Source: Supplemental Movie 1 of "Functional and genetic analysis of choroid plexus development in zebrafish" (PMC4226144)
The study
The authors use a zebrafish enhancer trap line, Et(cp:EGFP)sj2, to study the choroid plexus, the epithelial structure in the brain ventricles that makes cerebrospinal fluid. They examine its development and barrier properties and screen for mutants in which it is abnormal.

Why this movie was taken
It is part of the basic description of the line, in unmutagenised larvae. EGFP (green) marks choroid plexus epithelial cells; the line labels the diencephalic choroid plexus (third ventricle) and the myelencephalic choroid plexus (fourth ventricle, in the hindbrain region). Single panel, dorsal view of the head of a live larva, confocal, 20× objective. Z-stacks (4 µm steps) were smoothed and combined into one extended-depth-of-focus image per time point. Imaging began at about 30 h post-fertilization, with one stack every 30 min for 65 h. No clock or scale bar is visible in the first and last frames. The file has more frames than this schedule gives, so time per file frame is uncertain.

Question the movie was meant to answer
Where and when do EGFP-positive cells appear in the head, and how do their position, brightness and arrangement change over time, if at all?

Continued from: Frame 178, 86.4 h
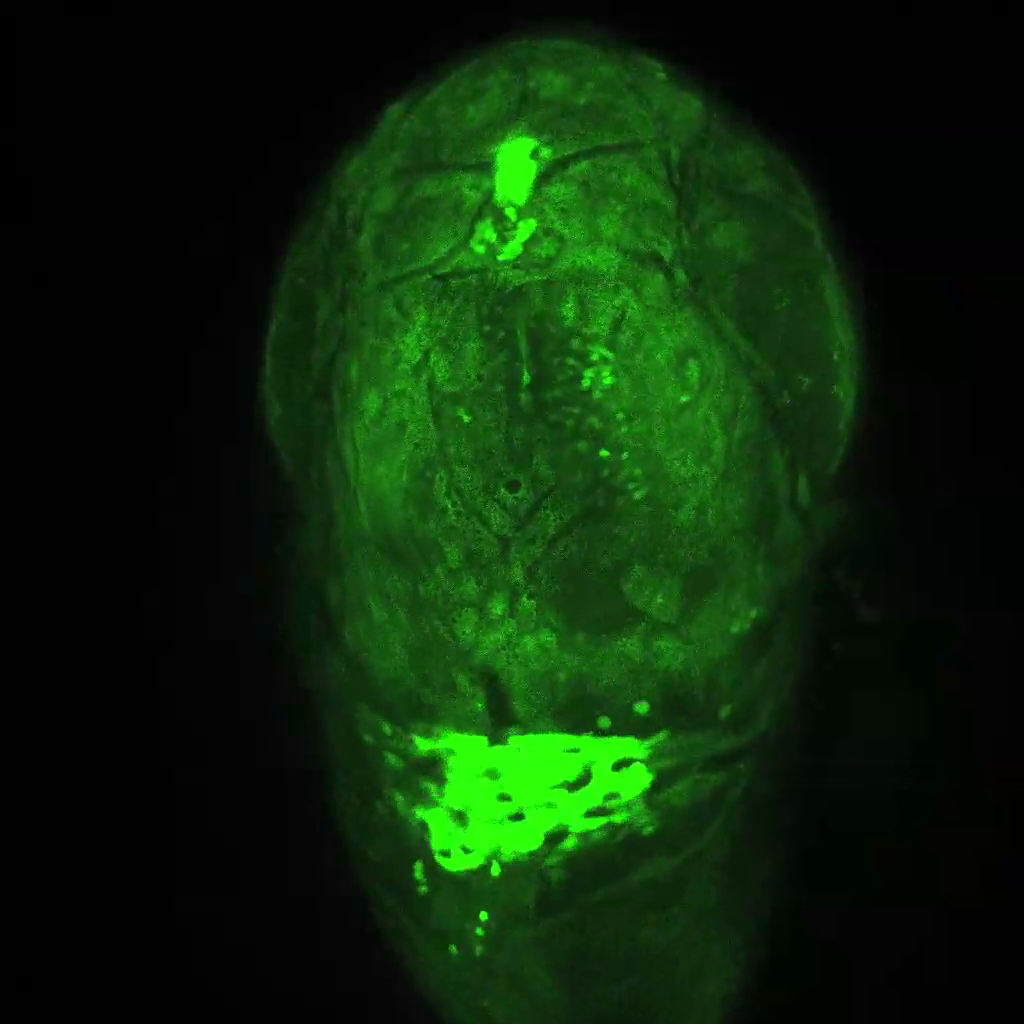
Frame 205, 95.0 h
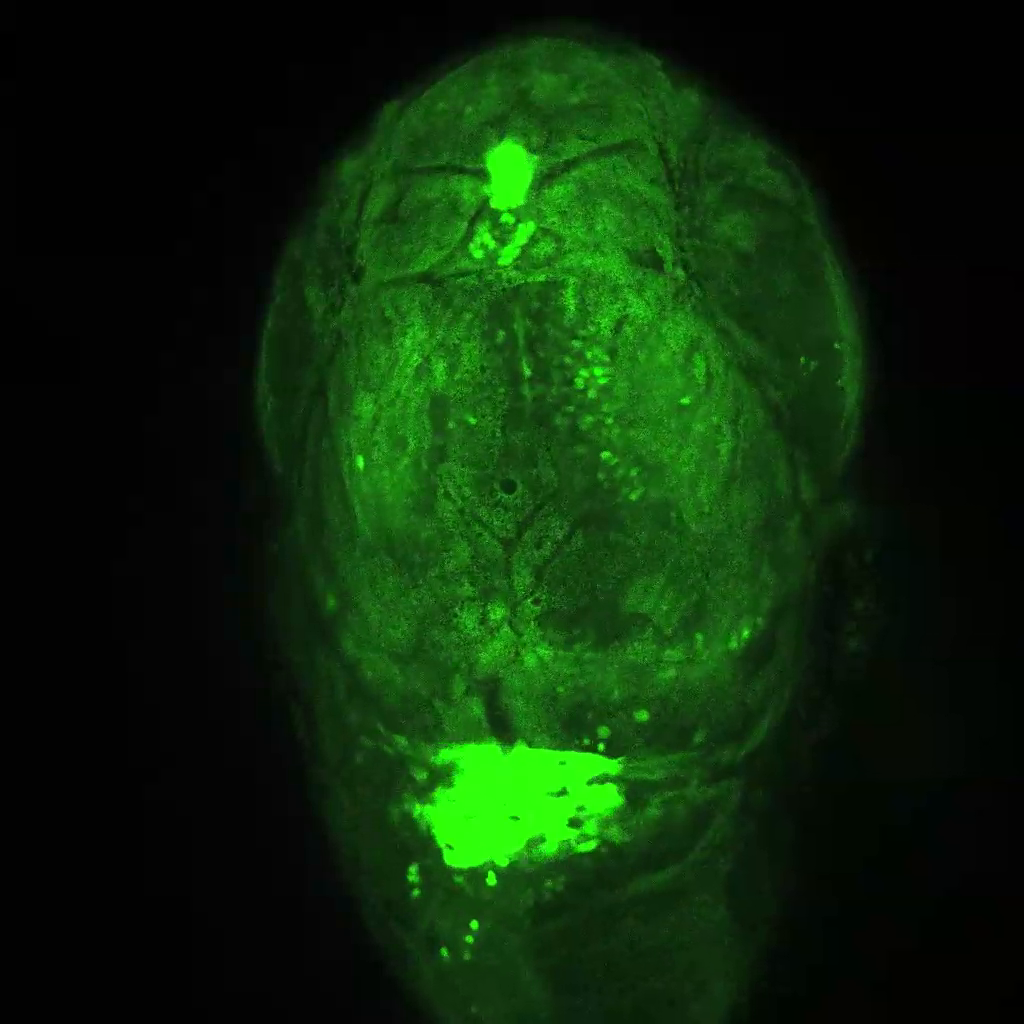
The myelencephalic plexus candidate now shows sideways compaction. Its width falls by about 16% from 86 h, well beyond the slight head drift. One lateral edge moves steadily toward the midline, while the opposite edge draws in mainly at its front corner. Judged from the dark midline track, probably the dorsal longitudinal vein, the mobile edge belongs to the half that looks wider. The head is rolled, so the other half is foreshortened and part of the inequality is probably projection. The front border retreats slightly and the rear nearly holds. Most remaining gaps narrow or close, leaving a few holes near the more mobile edge. Cells exchanging neighbours or contracting while staying attached would explain this; continued EGFP accumulation and saturation could also close gaps. Faint strands trail outward from the retreating edge, perhaps stretched roof tissue. The sheet still is not a compact midline cluster.

Several small puncta appear just ahead of its front edge from about 89 h and persist, possibly shed cells or fragments, though migrating cells remain possible.

The diencephalic candidate broadens at its front and its side notch fills, consistent with a neighbouring cell joining or brightening. The probable pineal rosette stays behind it with an open centre and distinct cells, so the two populations still do not visibly mix.

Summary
The choroid plexuses are roof epithelia that make cerebrospinal fluid and help form its barrier with blood; here, EGFP reports where the trapped enhancer is active. At 30 h, only a forebrain midline rosette, probably pineal, is strongly positive, amid dim scattered cells that may be pigment precursors. A separate patch appears ahead of it at about 50 h, gains a smaller neighbour, and forms one solid block by 78 h, the likely diencephalic plexus. The hindbrain roof brightens strongly later, as a broad field of separate cells from about 59 h. These cells become crosswise strands by 70 h and a nearly continuous sheet by 78 h. The sheet then shortens and narrows, by 95 h keeping about four-fifths of its 78 h width. A dark midline track, probably the dorsal longitudinal vein that supplies this plexus [PMC2528000], meets its front edge from about 78 h. Strong activation thus comes before sideways compaction at the hindbrain site, as expected if roof cells switch on the enhancer, then draw together while attached. Saturation hides late cell borders, so neighbour exchange, contraction and cell loss cannot be separated.

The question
The movie answers this partly. It shows where strong EGFP appears and in what order: rosette already at 30.0 h, diencephalic candidate from about 50 h (established at 63.5 h), and hindbrain field from about 59 h (separate cells at 63.5 h, sheet at 78.1 h). Small rounded EGFP-positive cells also persist behind the field, in a midline row from about 54 h and at one side; they may not be plexus. Between 63.5 and 95.0 h, both plexus candidates brighten and become more continuous; the hindbrain sheet also compacts without reaching a compact midline cluster. In a second wild-type larva of this line, the hindbrain field is already visible at 54 h and tightens at the midline by about 75 h, so timing, and perhaps order, varies. Identities rest on position and timing, because no second marker is present. Absolute times are uncertain, projection hides depth, and saturation prevents late brightness measurement. Movement versus new expression is unresolved for many cells.

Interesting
1. The hindbrain sheet compacts unequally: between 78.1 and 95.0 h, one lateral edge moves inward much farther than the other. That edge bounds the half that looks wider from the midline vein, and the head is rolled, so projection may explain much of this. Asymmetric tension or cell loss remains possible. Confidence is moderate for the unequal shift, low for a biological cause. Test: track photoconverted cells with a membrane marker in several level-mounted larvae, then cut junctions by laser on each side.

2. The rosette expresses EGFP long before the plexus candidates and stays distinct behind the diencephalic block. In the second wild-type larva a similar rosette fades as the block grows, and others found only plexus epithelium labelled at 5 days [PMC7840183]. I favour transient enhancer activity in the pineal, with moderate confidence; an early plexus population is the alternative. Test: co-label with a pineal reporter and a plexus marker, and trace rosette cells.

3. Dark tracks meet both plexus sites: from the sides at the diencephalic block (70 to 95 h), and along the midline at the hindbrain sheet. The paired midbrain tracks and the midline track match known veins; confidence is moderate to high there, and moderate in the forebrain. Whether vessels guide compaction is unknown. Test: image with a kdrl:mCherry vessel reporter, and block vessel formation.

